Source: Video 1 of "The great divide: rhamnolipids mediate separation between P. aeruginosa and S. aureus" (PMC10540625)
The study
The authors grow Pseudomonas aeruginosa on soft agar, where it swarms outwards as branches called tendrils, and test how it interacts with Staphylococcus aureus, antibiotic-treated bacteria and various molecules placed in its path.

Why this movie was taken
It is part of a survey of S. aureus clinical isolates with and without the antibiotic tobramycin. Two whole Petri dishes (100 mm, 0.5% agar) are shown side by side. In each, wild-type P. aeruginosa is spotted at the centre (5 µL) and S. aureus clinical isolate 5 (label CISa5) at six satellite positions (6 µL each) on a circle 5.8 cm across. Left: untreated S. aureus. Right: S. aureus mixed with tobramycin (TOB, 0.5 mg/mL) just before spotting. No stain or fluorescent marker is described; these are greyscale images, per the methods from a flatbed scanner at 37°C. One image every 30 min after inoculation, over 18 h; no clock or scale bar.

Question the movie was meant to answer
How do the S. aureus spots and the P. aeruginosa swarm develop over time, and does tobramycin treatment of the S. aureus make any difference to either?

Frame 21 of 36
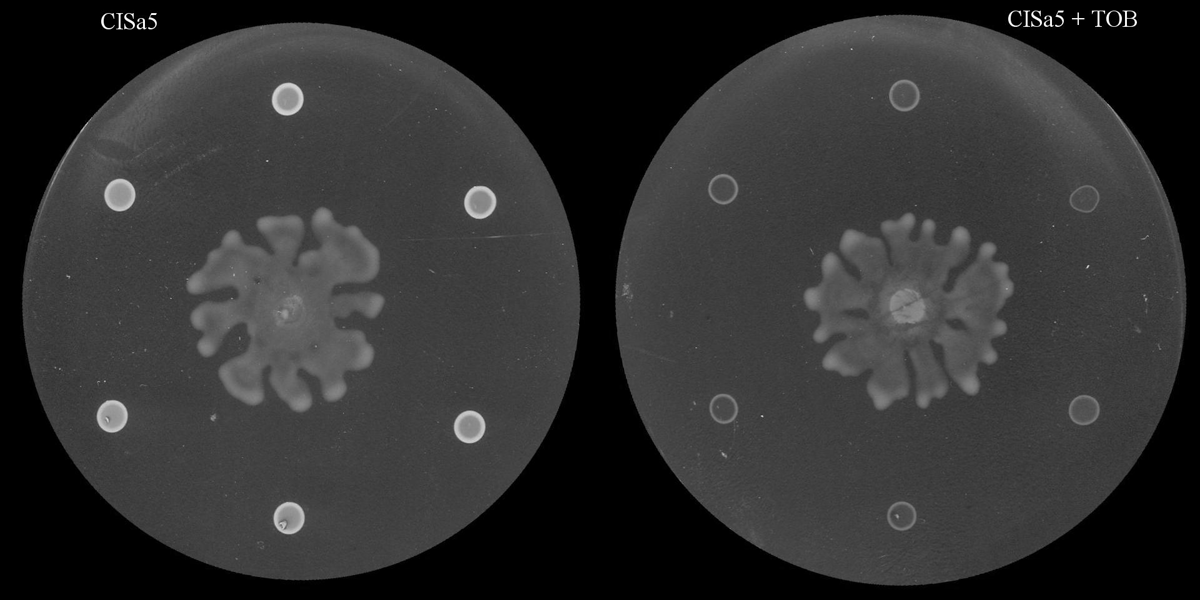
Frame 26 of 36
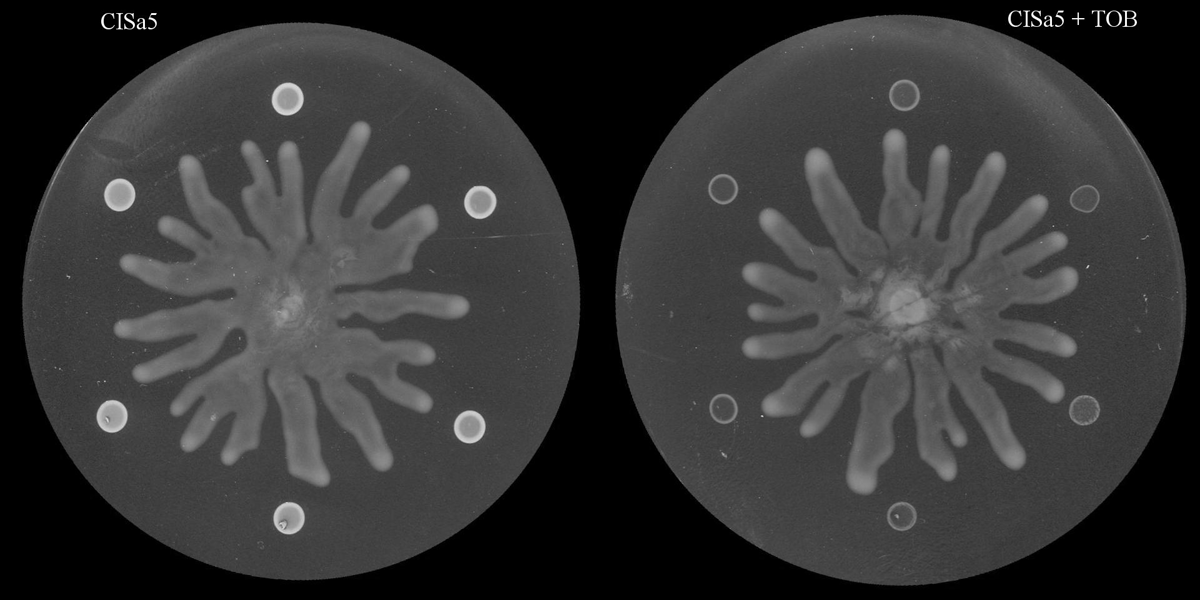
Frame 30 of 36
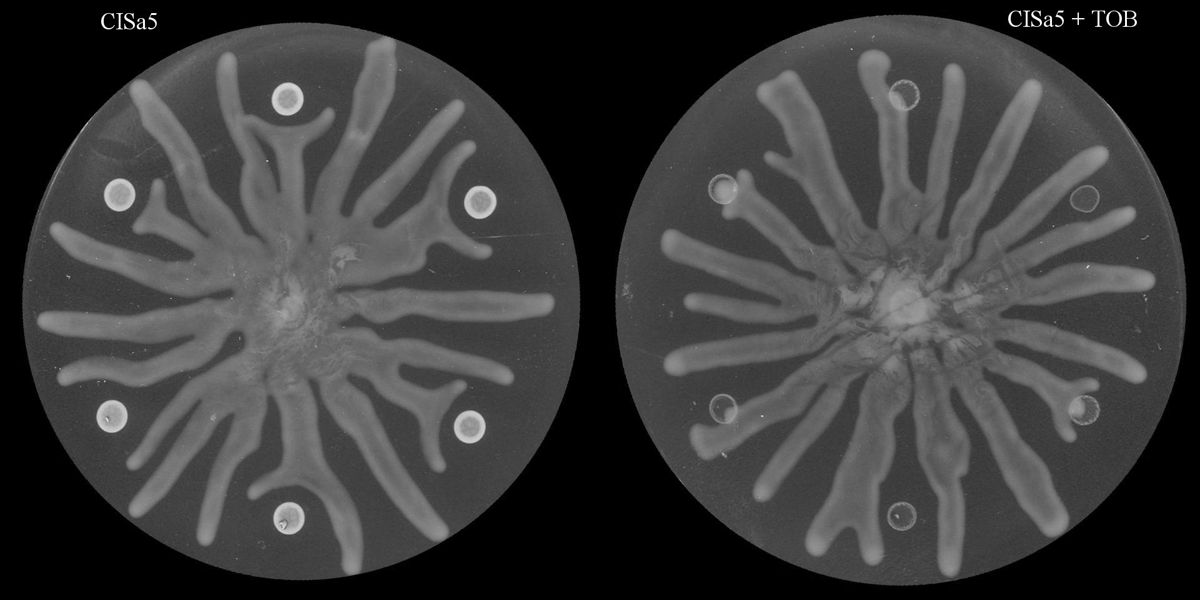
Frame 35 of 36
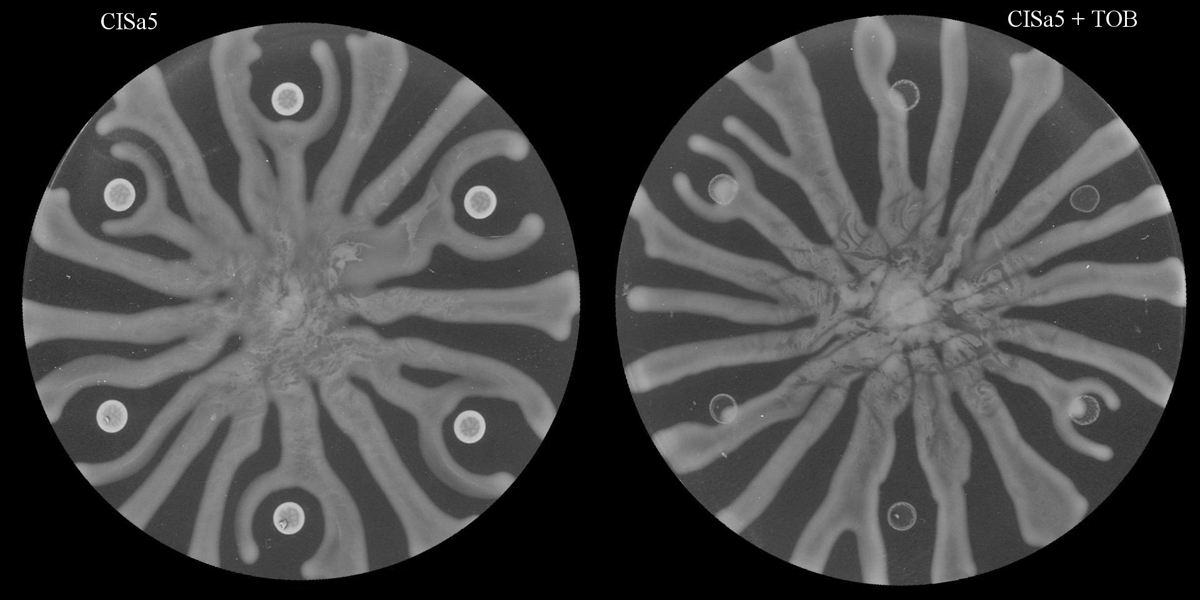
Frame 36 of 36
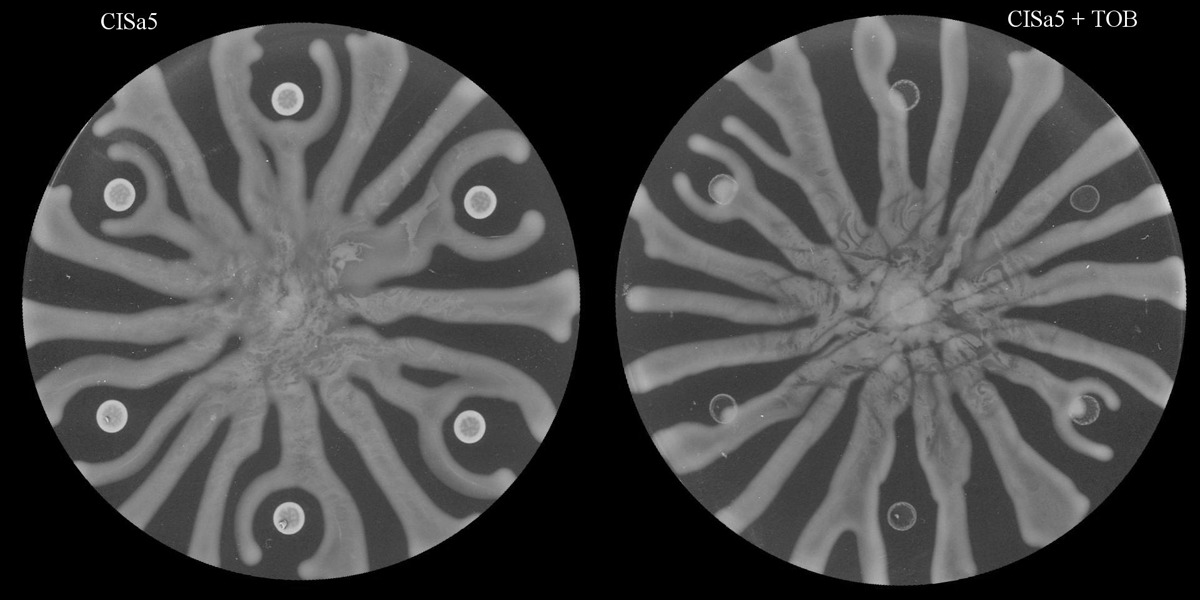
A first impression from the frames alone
Tendril arms curl around behind living S. aureus at a roughly steady stand-off instead of just veering away. Seen: the blocked tips flatten, fork, and send out arms that bend around the colony. The upper-left arm hooks over the colony's outer side, the upper-right arms hook inward toward each other, and a tendril passing the lower-left colony arches around it. Inference: simple repulsion, once passed, predicts arms leaving along a tangent or heading straight for the dish edge. Curling back suggests a preferred distance, such as short-range exclusion combined with longer-range attraction, or arms following a curved ridge of surfactant or fluid around the colony. Staphylococcal factors have been reported in other work to attract P. aeruginosa twitching motility, but whether this acts on swarms is unknown. Repulsion from neighbouring tendrils could also bend the arms.

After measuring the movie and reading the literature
Swarm branches bend around living S. aureus colonies
On one plate, Pseudomonas swarm branches that had passed a living Staphylococcus colony bent in behind it, but they did not keep a fixed distance, and similar bending round some spots without Staphylococcus means attraction to the colony is not needed to explain it.

On soft agar, P. aeruginosa branches that run into a living S. aureus colony flatten, fork and send arms around it. The first reader noticed that these arms do not simply leave for the dish edge, and suggested a preferred distance. The decisive test, a lone colony with the surfactant imaged, does not exist in these movies, so the cause remains untested.

The bending is real on this one plate. In 14 of 14 tip steps behind a colony and 4-8 mm from the rim, the tip turns towards the colony's side, by a median 22 degrees; branches elsewhere stay within about 5 degrees of straight outward growth. Within 4 mm of the rim every branch veers, so part of the upper-right hook is a rim effect.

The "steady stand-off" mostly fails. The gap is about 0.5-2.4 mm in front and 3-6 mm at the sides and behind, and the front gap narrows with time. In 6 of 6 fully printed tracks that pass a colony, the tip drifts outward while moving. Only 2 of those 6 later turn back, when nearly stalled. One upper-left arm, held at about 5 mm for five frames, does fit the reader's description.

Attraction to living S. aureus is not needed, though not excluded. Branches also bend round inert silicone drops, round at least one spot of antibiotic-treated P. aeruginosa, and clearly round two of six spots of the surfactant surfactin. Spots of a mutant lacking rhamnolipid are entered. In the reflection movies the swarm's surfactant layer is dented by the spots and flows round them ahead of the branches. The likeliest account is that this altered layer steers the branches, close to the reader's fluid-boundary alternative. Some evidence goes against a simple version: in one place the arm swings wider than the surfactant front, and in another the front closes behind a colony while branches run nearly straight. Avoidance of neighbouring branches probably helps; my attempt to separate it was not decisive.

The source paper already contains the core. Its text describes surfactant and branches moving around repellent spots, its model drawing, Figure 8C, shows two arms curving behind a colony, and Figure S3A shows these curls. Its repulsion radius is measured only sideways, so distances behind the colony are unplotted. That modest measurement is all that is left as new.

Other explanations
1) Avoidance of neighbouring branches plus vacant space behind the colony: about 22% as main cause, likely a contributor. For: neighbours flank every arm, and a direction away from nearby swarm cells fits headings within a median 9 deg. Against: undecided, since that test includes the arm itself. 2) Long-range attraction to S. aureus with short-range exclusion: about 7%. For: UL arm holds about 5 mm; UR tips turn back. Against: distance grows in 6 of 6 fully printed passing tracks while moving; similar bending at some spots without S. aureus. Not excluded. 3) Dish-rim effect alone: about 5%; real within 4 mm of the rim and part of the UR upper hook, but 14 of 14 steps already bend at 4-8 mm. 4) Segmentation or display artefact: about 1%; contours overlay well and the curl is visible unprocessed.

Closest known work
PMC10540625 (source, opened): the same curls in Fig. S3A and drawn in Fig. 8C, same surfactant mechanism; what is left is only the gap and heading measurements behind one plate's colonies. PMC10327653 (opened by keyword): same laboratory; surfactant deflection is reported to move branches, and branches avoid each other; no wrapping arms in the passages read. PMC10802355 (not opened; abstract opening only): S. aureus exoproducts induce P. aeruginosa surface motility in another assay. PMC10540860 (not opened): swarming biophysics review.

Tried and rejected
Constant stand-off: rejected in general, though the UL upper arm fits it. Curl as a rim effect only: rejected. Neighbour-repulsion field: not discriminating, because it includes the tip's own arm. Tangent test in a check uses step starts and flatters the tangent; a check uses step ends; the mid-step value lies between. Adding the colony as an equal-strength long-range repeller worsened the fit to 31 deg, but the weighting is arbitrary. Skeleton links are automatic; some may be fragments or branch swaps. TOB spot positions were estimated by eye.

